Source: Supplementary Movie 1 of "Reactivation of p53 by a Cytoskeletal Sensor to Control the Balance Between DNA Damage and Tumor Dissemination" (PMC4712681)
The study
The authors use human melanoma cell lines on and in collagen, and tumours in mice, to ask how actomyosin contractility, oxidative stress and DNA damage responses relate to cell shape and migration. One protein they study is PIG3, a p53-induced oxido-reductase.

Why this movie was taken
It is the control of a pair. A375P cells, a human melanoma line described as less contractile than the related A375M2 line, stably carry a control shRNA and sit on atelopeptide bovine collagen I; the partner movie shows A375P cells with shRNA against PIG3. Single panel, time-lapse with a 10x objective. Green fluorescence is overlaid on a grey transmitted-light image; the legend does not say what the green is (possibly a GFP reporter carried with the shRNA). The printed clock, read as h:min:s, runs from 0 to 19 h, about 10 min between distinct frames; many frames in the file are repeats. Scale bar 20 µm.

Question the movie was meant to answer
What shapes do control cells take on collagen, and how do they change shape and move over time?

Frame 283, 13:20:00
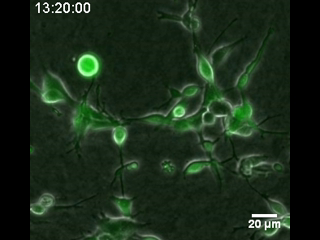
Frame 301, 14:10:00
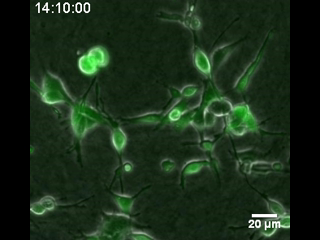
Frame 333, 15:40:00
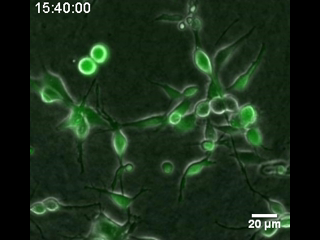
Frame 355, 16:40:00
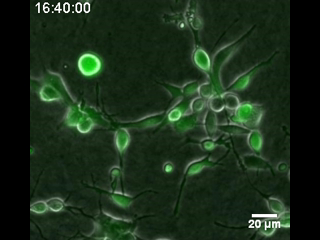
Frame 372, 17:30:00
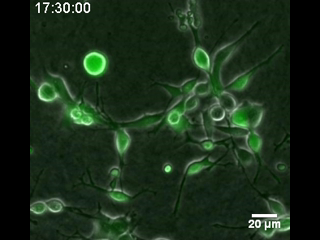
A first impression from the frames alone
Two apparently complete daughters rejoin into one cell about two hours after splitting. Seen: one sphere becomes two overlapping bodies by 14:10. They lie as adjoining smooth spheres from 14:40 to 15:40 with centres about 13 µm apart, press together around 16:00, and are a single smooth sphere of about 18 µm by 16:20-16:30. Two 14 µm spheres pooling their volume would give about that size, which speaks against one daughter hiding behind the other. Established: most failed cytokinesis regresses early; late reopening after a furrow has nearly finished is less usual, and adhesion-dependent traction can help abscission. Inference: without traction to pull the sisters apart, an unsevered bridge reopened and cortical tension drew them into one binucleate, tetraploid cell. Rejoining is fairly secure; the mechanism is not.

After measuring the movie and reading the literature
Divided melanoma cell rejoins its sister
One rounded melanoma cell on collagen split into two equal balls and, about two hours later, became one smooth ball again, most likely because the last step of division failed, although the movie cannot exclude two sisters pressed tightly together.

The tests that would settle the mechanism need nuclear, membrane or midbody labels, and this film has none. What follows concerns one cell.

A bright melanoma cell standing apart in the control movie divides and then seems to undo the division. It is one sphere at 14:00, two bodies at 14:10, and two clean, equal, touching spheres from 14:40 to 15:50. At 16:00 they flatten together, at 16:10 they share one dumbbell contour, and at 16:20 there is one ball, which lasts to the end at 19:00.

Each sister is 16.1 µm across and the ball about 20.2 µm; pooling two equal volumes predicts 20.3 µm. Total green is kept, so neither sister left or hid. The bright boundary disappears between 16:00 and 16:10, and the interior becomes as clear as before division. The observation is confirmed, 1 of 1.

Its meaning is less certain. Pooled size does not show that membranes merged, since two compacted sisters have the same volume. Of six isolated divisions followed in Movies 1 to 3, four ended in one outline and two stayed as two bodies as far as followed. But in none of the other three did the interior clear as in the focal cell, and one of them shrank. One Movie 2 case later gave two successive two-way divisions, as though two cells had been there all along, or a binucleate cell had pulled apart. These cases do not count as repeats of fusion, and they lower my confidence. I favour true rejoining of the focal cell at about 70%, with compacted sisters the main rival at about 22%.

The likeliest mechanism is late furrow regression through an uncut bridge. The bridge, binucleate state and tetraploidy are inferred. Lack of traction as the cause is untested. The cell was round for about 3.5 h before dividing, against 1.2 h in the one other cell timed, so a mitotic or chromosome fault is as plausible. No comparison of control with PIG3 loss is possible.

Figure 3, Supplementary Figure 3 and the text read do not report it. The biology is known: the nearest paper shows late regression of fibroblasts on soft gels; regressing bridges last hours; BRAF V600E drives failed cytokinesis; detached cells stall at abscission. What is left as new is a single unlabelled A375P example on collagen. Its practical use is a caution that outline alone may mistake two sisters for one cell.

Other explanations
1. Two sisters compacted into one ball, boundary invisible: about 22%. For: same volume expected; the first Movie 2 pair shared one outline from f94-f97 and looked like one spread cell until about f355, then one round cell divided (f365-f369) while a spread part stayed, rounded (f390) and divided (f394-f397), giving four bodies; no third cell seen joining. That case could also be a binucleate cell that pulled apart. Against, in the focal cell only: core/rim fell to 0.36, while Movie 4 doublets stayed at 0.68-0.93 and the look-alikes mostly at 0.7 or above.
2. Complete abscission, then sister-sister membrane fusion: about 4%. Not separable here from regression.
3. Entosis: about 3%. Pools volume too, but should leave an inner ring; none seen.
4. One sister hidden or lost: under 1%. Outline 20 µm, not 16, and green kept.
5. Splice or file artefact: under 1%.

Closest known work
Nearest, PMC4571092 (opened): fibroblasts on soft hydrogels form furrow and midbody, then regress; about 23% binucleate, shown live. Same: late regression on a soft matrix. Differs: normal fibroblasts, fibronectin-coated gel, nuclei and midbody labelled.
PMC5355243 (opened): bridge regression after 165 ± 111 or 354 ± 376 min in asbestos-treated cells. Same delay; different cause.
PMC9287415 (opened): BRAF V600E causes furrow regression in RPE-1 cells and binucleate melanocytes in zebrafish. A375 carries this mutation (established knowledge, not looked up).
PMC6702736 (opened): detached fibroblasts stall at abscission; some regress.
PMC13047055 (opened): daughter re-coalescence in engineered mouse stem cells.
PMC5412395 (opened): review, v-Src furrow regression.
PMC3741384, PMC5058720, PMC5823655, PMC3343085: abstracts only.
Left as new: one unlabelled A375P example on atelopeptide collagen.

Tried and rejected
Hidden or lost sister: rejected. Splice: rejected. Using the look-alikes as repeats of fusion: rejected, 0 of 3 cleared their interior. Movie 2 as tetraploidy shown by multipolar division: rejected, two successive two-way divisions. Movie 1 bottom division (f72-f151): sisters flatten beside a larger body, not scorable. Movie 1 central cluster: too crowded to score. Movie 4 upper pair keeps a waist and usually inner lines; lower pair begins as two separate cells; neither counted. Automatic search: missed the focal event; of its 6 hits, 2 were Movie 2 look-alikes, 2 were divisions that stayed two, and 2 were not divisions.

